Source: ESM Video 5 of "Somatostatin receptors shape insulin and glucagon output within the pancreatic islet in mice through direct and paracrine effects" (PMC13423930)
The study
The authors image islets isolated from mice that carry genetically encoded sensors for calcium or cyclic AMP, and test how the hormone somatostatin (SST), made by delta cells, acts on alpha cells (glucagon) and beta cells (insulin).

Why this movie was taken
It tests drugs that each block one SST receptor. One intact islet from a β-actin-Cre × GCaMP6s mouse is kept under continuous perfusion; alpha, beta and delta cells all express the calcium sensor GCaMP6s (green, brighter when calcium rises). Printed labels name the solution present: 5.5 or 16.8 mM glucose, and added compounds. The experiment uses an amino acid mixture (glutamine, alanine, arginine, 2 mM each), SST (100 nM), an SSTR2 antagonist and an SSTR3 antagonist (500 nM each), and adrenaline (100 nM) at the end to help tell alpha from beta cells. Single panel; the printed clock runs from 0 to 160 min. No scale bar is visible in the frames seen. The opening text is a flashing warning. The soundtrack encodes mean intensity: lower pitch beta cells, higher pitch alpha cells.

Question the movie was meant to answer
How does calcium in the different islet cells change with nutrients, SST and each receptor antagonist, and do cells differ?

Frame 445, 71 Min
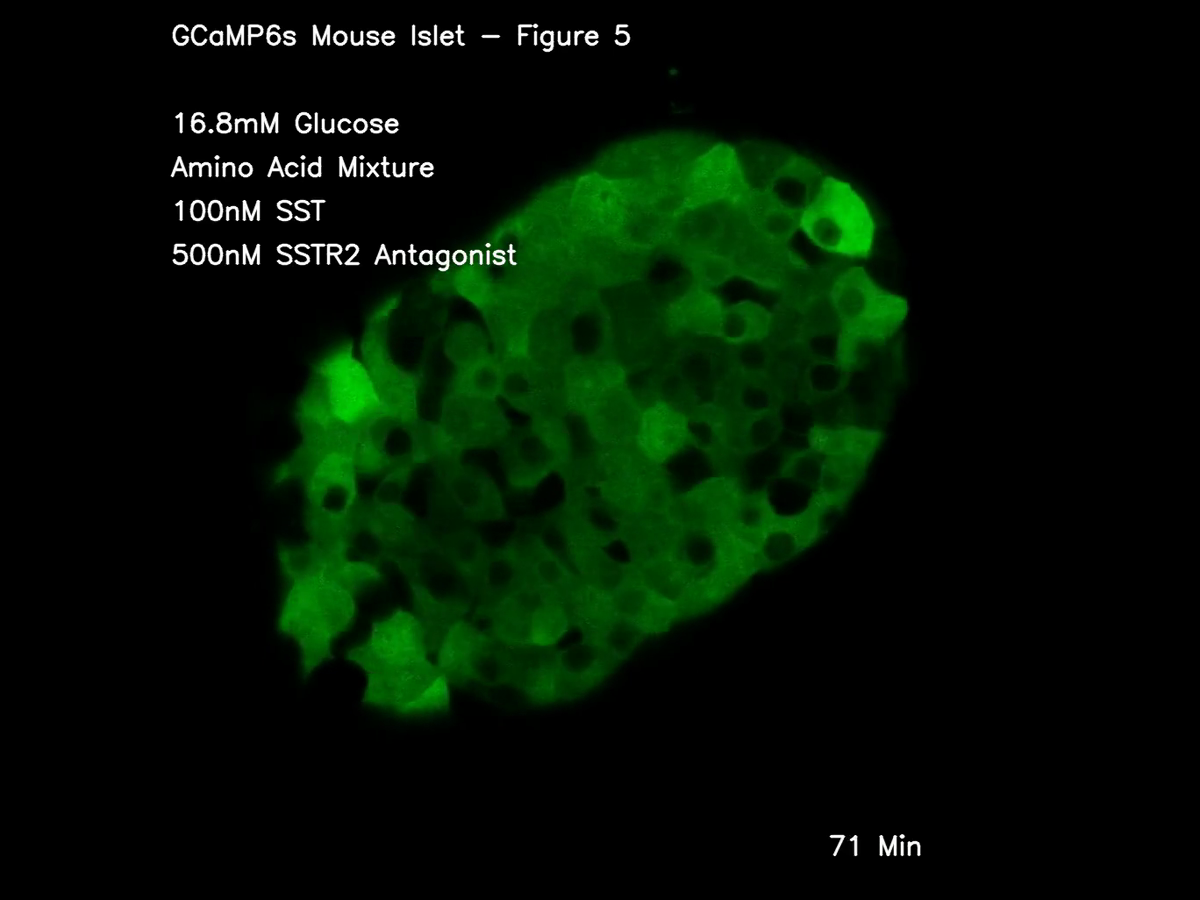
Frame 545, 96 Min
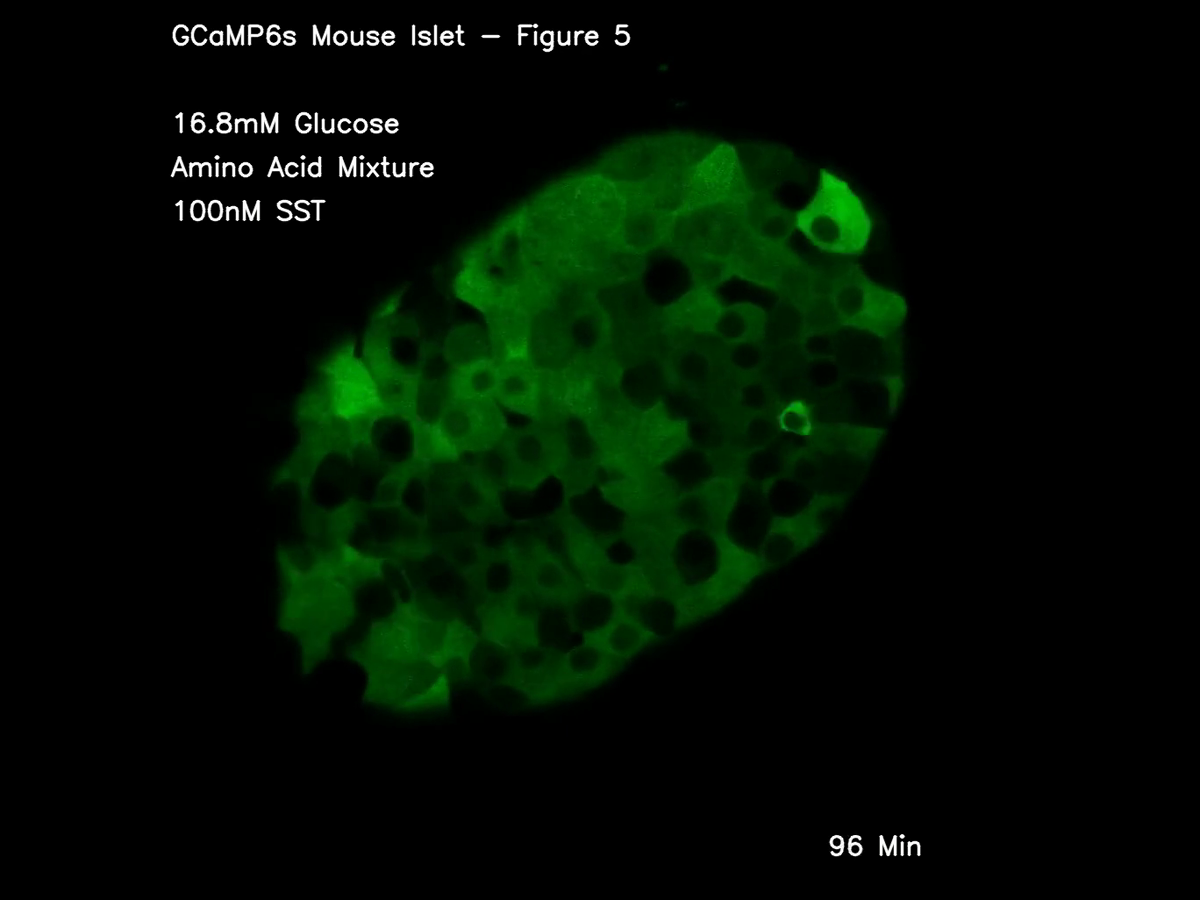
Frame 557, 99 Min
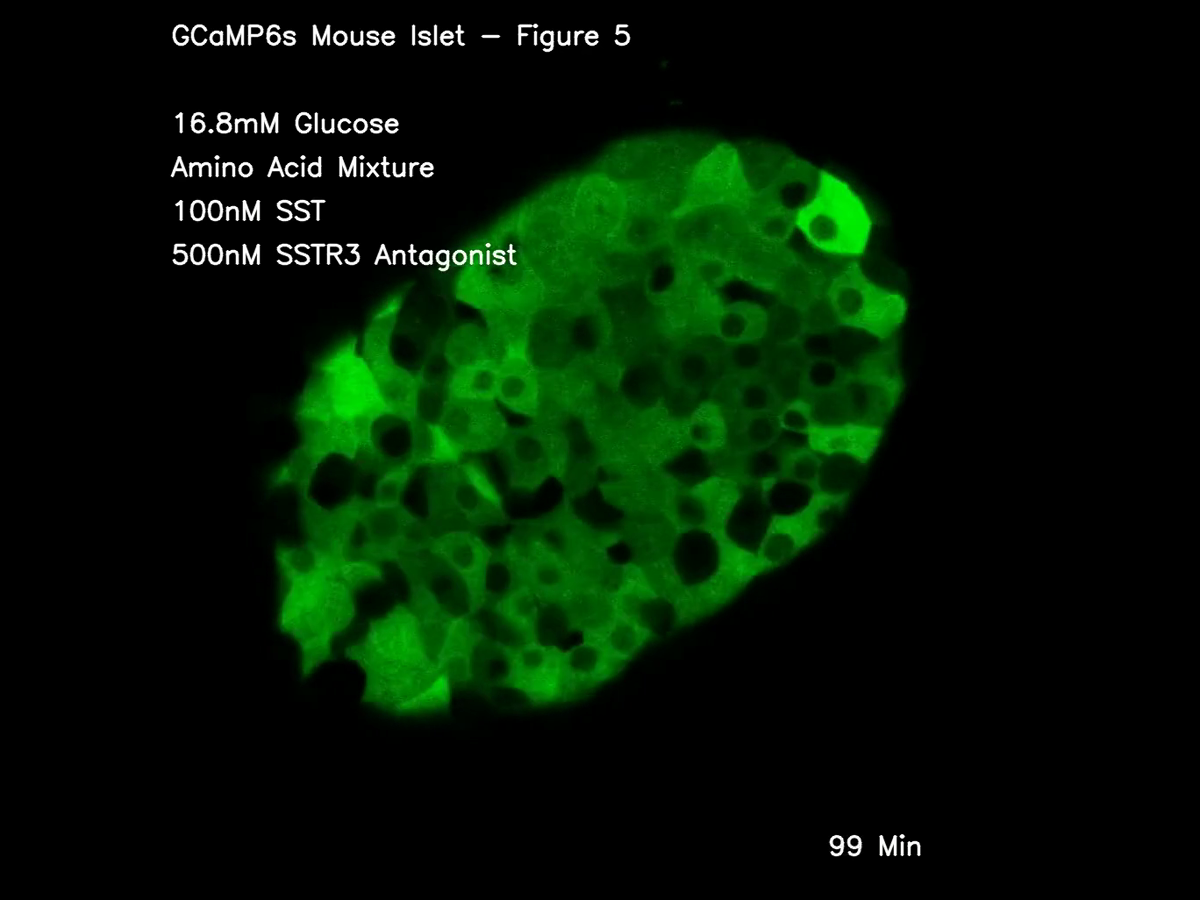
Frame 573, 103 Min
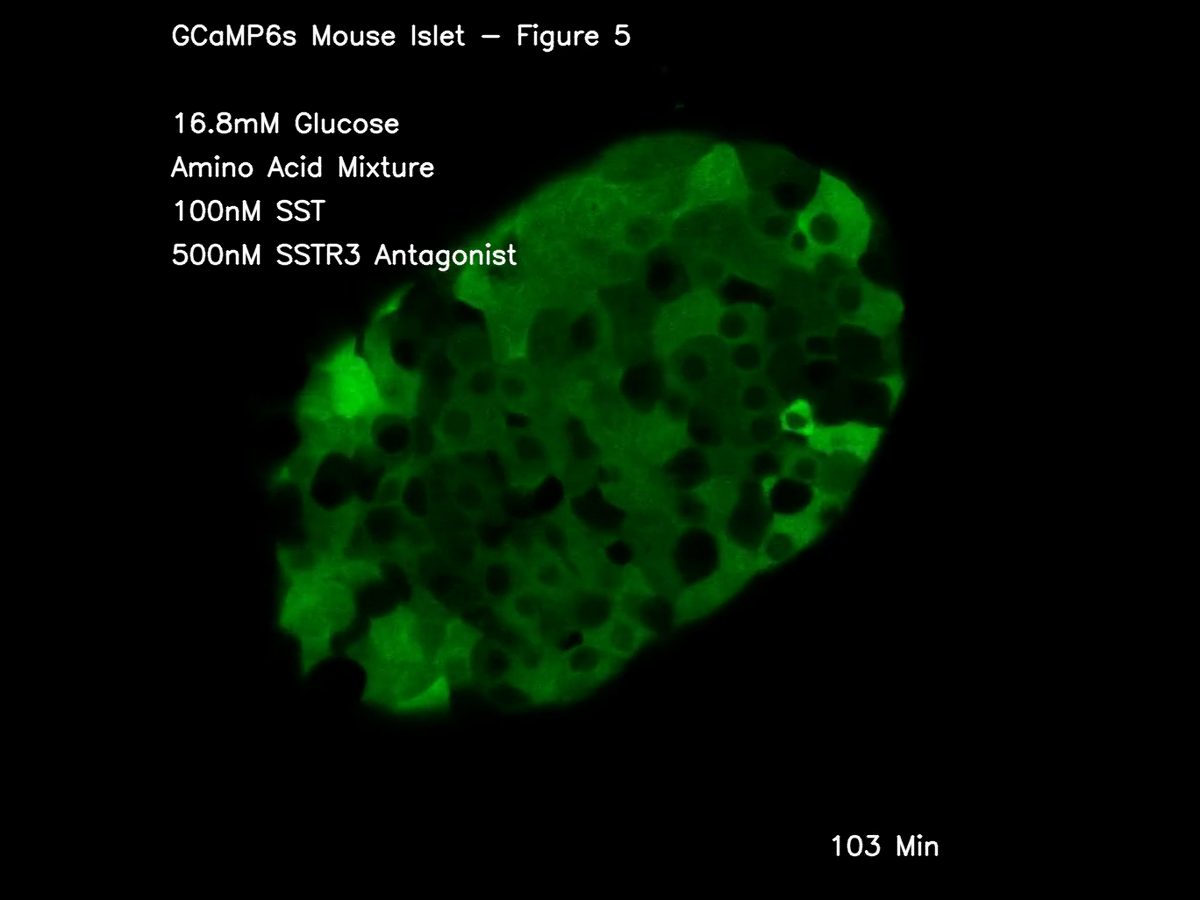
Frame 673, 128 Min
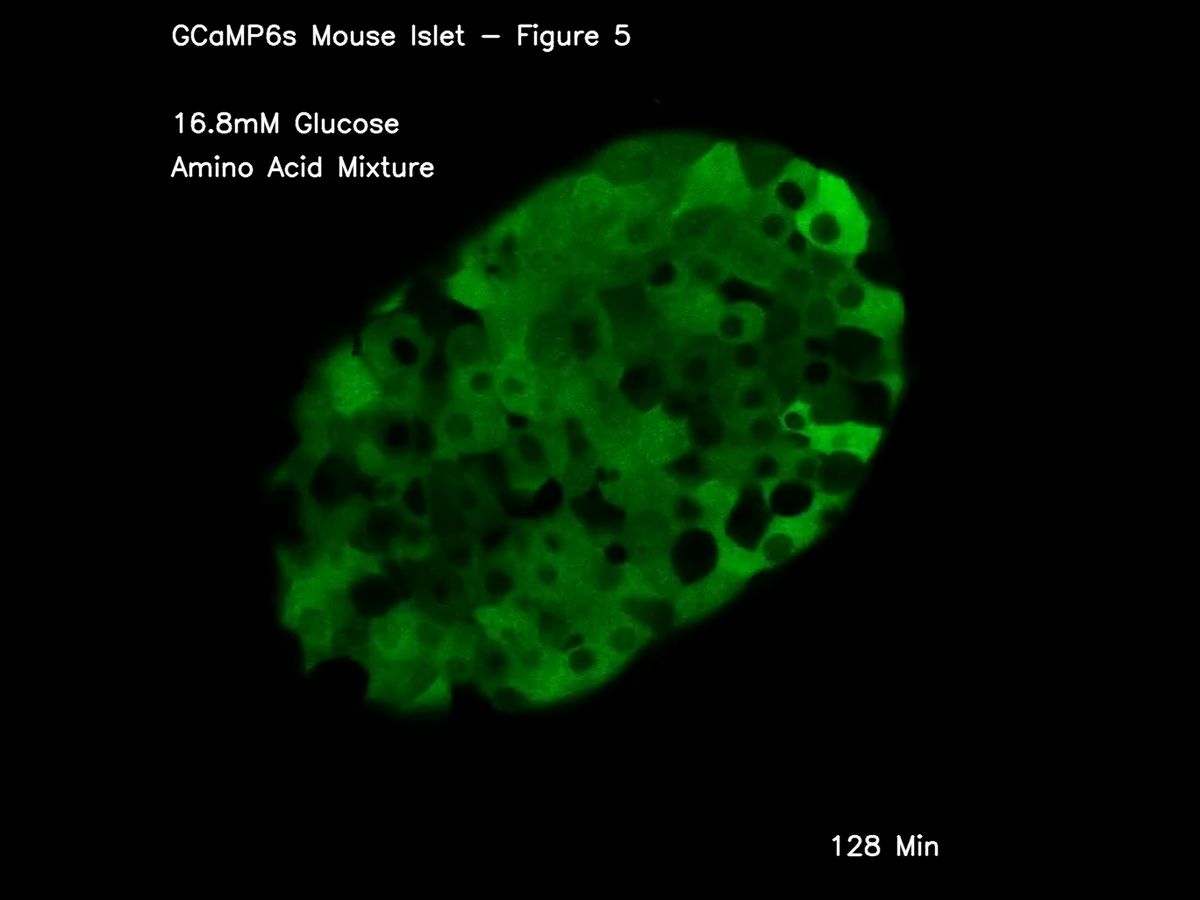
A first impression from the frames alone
Blocking one receptor releases cells more strongly than removing the added somatostatin. Seen: under the SSTR2 antagonist up to thirteen of seventeen alpha-like cells are lit at once and mean beta calcium rises by about 40%. Under the SSTR3 antagonist mean beta calcium rises by about 70%. Removing somatostatin gives only five alpha-like cells at 128 and a modest beta rise. Inference: the antagonists may also block somatostatin secreted inside the islet or basal receptor signalling, which washing out added hormone cannot do. Slow washout, run-down and cycle phase are alternatives.

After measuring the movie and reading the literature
Receptor blockers briefly beat removing the hormone
In one mouse islet, the first calcium burst after an SSTR2 blocker was bigger than the burst after washing somatostatin away in 17 of 18 glucagon cells, but the advantage was gone about five minutes later, the insulin cells then fell, and the paper already plots this without comment.

The tests that would name the cause - reversed order, blocker without somatostatin, islets lacking somatostatin - are not in these movies. What follows is timing and size.

In this islet, alpha cells answered receptor block more strongly at first than they answered removal of somatostatin an hour later. The early rise was larger than on removal in 17 of 18 alpha cells for the SSTR2 blocker and 15 of 18 for the SSTR3 blocker, with mean steps of +22, +17 and +8 against a no-switch scatter of 0.9. Drift, saturation and beta bleed-through do not explain it.

It is a burst. Between 5.5 and 10 minutes only 11 and 8 of 18 cells still beat removal. Beta cells do not share the SSTR2 effect: measured trough to peak, the rises are 40% (SSTR2), 71% (SSTR3) and 54% (removal), and late under SSTR2 block only 10 of 132 islet tiles beat removal. SSTR3 block does beat it, in 118 tiles early and 103 late.

Washout itself works after a short exposure: mean alpha calcium recovers about what somatostatin took, intact or dispersed, exceeding the earlier level in 9 of 19 and 13 of 28 ROIs or fewer. Here too, removal put 9 of 18 alpha cells above their pre-somatostatin mean, while SSTR2 block put 17 above it, and 14 above their best earlier window. Run-down alone cannot do that. Local somatostatin or an overshoot after sudden block could.

Movie 7 cuts both ways. In dispersed beta cells, where local somatostatin should be low, SSTR3 block raised cAMP more than removal in 166 of 186 objects, and 163 late, so asymmetry alone does not prove islet somatostatin; but it was sustained, unlike the alpha burst. SSTR2 block managed 52 of 186. Calcium there did not clearly overshoot. No dispersed alpha blocker run exists.

I give overshoot plus fixed order about 50%, endogenous somatostatin as a major contributor 35%, inverse agonism or off-target action 15%.

The source plots the asymmetry over 16 islets in Fig. 5a without comparing the steps. Its Fig. 8 shows that SSTR2 blocker alone raises glucagon and insulin, and PMC7322681 shows such a blocker raising alpha calcium oscillations without added hormone. Endogenous tone is therefore known; only the brevity of the alpha advantage is added here. The somatostatin bar in Fig. 5a ends near 120 minutes while label and response are at 128, probably a drawing error.

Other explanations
A. Endogenous delta-cell SST (reader's inference), about 35% as a major contributor, mainly alpha SSTR2. For: early SSTR2 response exceeds the pre-SST mean in 17/18 and best window in 14/18; removal 9/18 and 5/18; SSTR2 antagonist alone, no added SST, raises glucagon and insulin secretion (Fig. 8). Against: advantage lost late (11/18); SSTR3 block in dispersed beta cells, where local SST should be diluted, shows a similar asymmetry (166/186). That counter is limited: it is beta/SSTR3/cAMP, cultures contain clumps, and no dispersed alpha antagonist run exists.
B. Basal receptor signalling/inverse agonism or off-target action, about 15%. For: SSTR3 blocker cAMP exceeded pre-SST in 141/186 dissociated cells versus 15/186 on removal; it also raises alpha calcium despite no alpha SSTR3 protein, unexplained by the authors. Against: Movie 7 calcium did not clearly overshoot (early 75.5 against pre-SST 74.5) and then fell below its SST level (59.5 against 66.4); GIP desensitisation and display ceiling confound cAMP.
C. Slow washout: unlikely; sharp response at the 128 min label. Caveat: Fig. 5a draws SST ending near 120 and the ESM text implies 115; a misdrawn bar is inferred.
D. Cycle phase/perfusion-switch bumps: alpha steps far outside the no-switch null; for beta, partly open, since beta peaks +28% around SSTR2-blocker removal, close to +32% on SST removal.
E. Drift, saturation, beta bleed-through: do not explain the early ranking.

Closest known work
Nearest: the source PMC13423930 (opened) - same experiment plotted in Fig. 5a, and SSTR2 antagonist alone acting in Fig. 8. Left as new: only the explicit comparison and the measurement that the alpha advantage is phasic. PMC7322681 (opened, passages): SSTR2 antagonist CYN154806 without added SST at 6 mM glucose raises mouse alpha calcium oscillation frequency; same endogenous-tone principle, no removal comparison in passages read. PMC13655181 (opened, passages): combined SSTR2/3 antagonists make alpha cells hyperactive in slices; glucose ramp, no removal comparison seen. PMC10478741 (opened, passages): SSTR3 but not SSTR2 antagonist diminishes SST suppression of insulin secretion. PMC11914567 (opened, passages): SST lowers ciliary and cytosolic cAMP; no antagonist overshoot in passages read. PMC11726413 and PMC10829877: search hits, not opened.

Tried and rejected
Narrowed: "blocking releases cells more strongly" holds for early alpha calcium and for beta cells under SSTR3 block only. Rejected: SSTR2 block releasing beta cells more than removal (40% against 54% trough-to-peak; late 10/132 tiles), although the 89/132 early tiles and early mean step (+13.4 against +10.9) go mildly the other way. Rejected as sole cause: random cycle phase (31-time null, overlapping windows), drift, saturation, beta bleed, slow washout after short exposure.
Measurements against my main reading: sustained SSTR3 advantage in Movie 7 cAMP (163/186 late) and in main-movie beta tiles (103/132 late); 14/18 alpha cells above best pre-SST window; raw late SSTR3-versus-removal p=0.056. Against the paper's null for SSTR2 in dissociated cells: my whole-field Movie 7 calcium rose 56.2 to 64.5 early under SSTR2 blocker, more than on removal (51.5 to 56.9), though this may be oscillation.
Limits: Movie 7 cAMP is pseudocolour and can clip; clock of Movie 3 taken from Fig. 3; Movies 2 and 3 alpha ROIs lack bleed correction; first Movie 7 run failed for memory and was redone (35, 38).

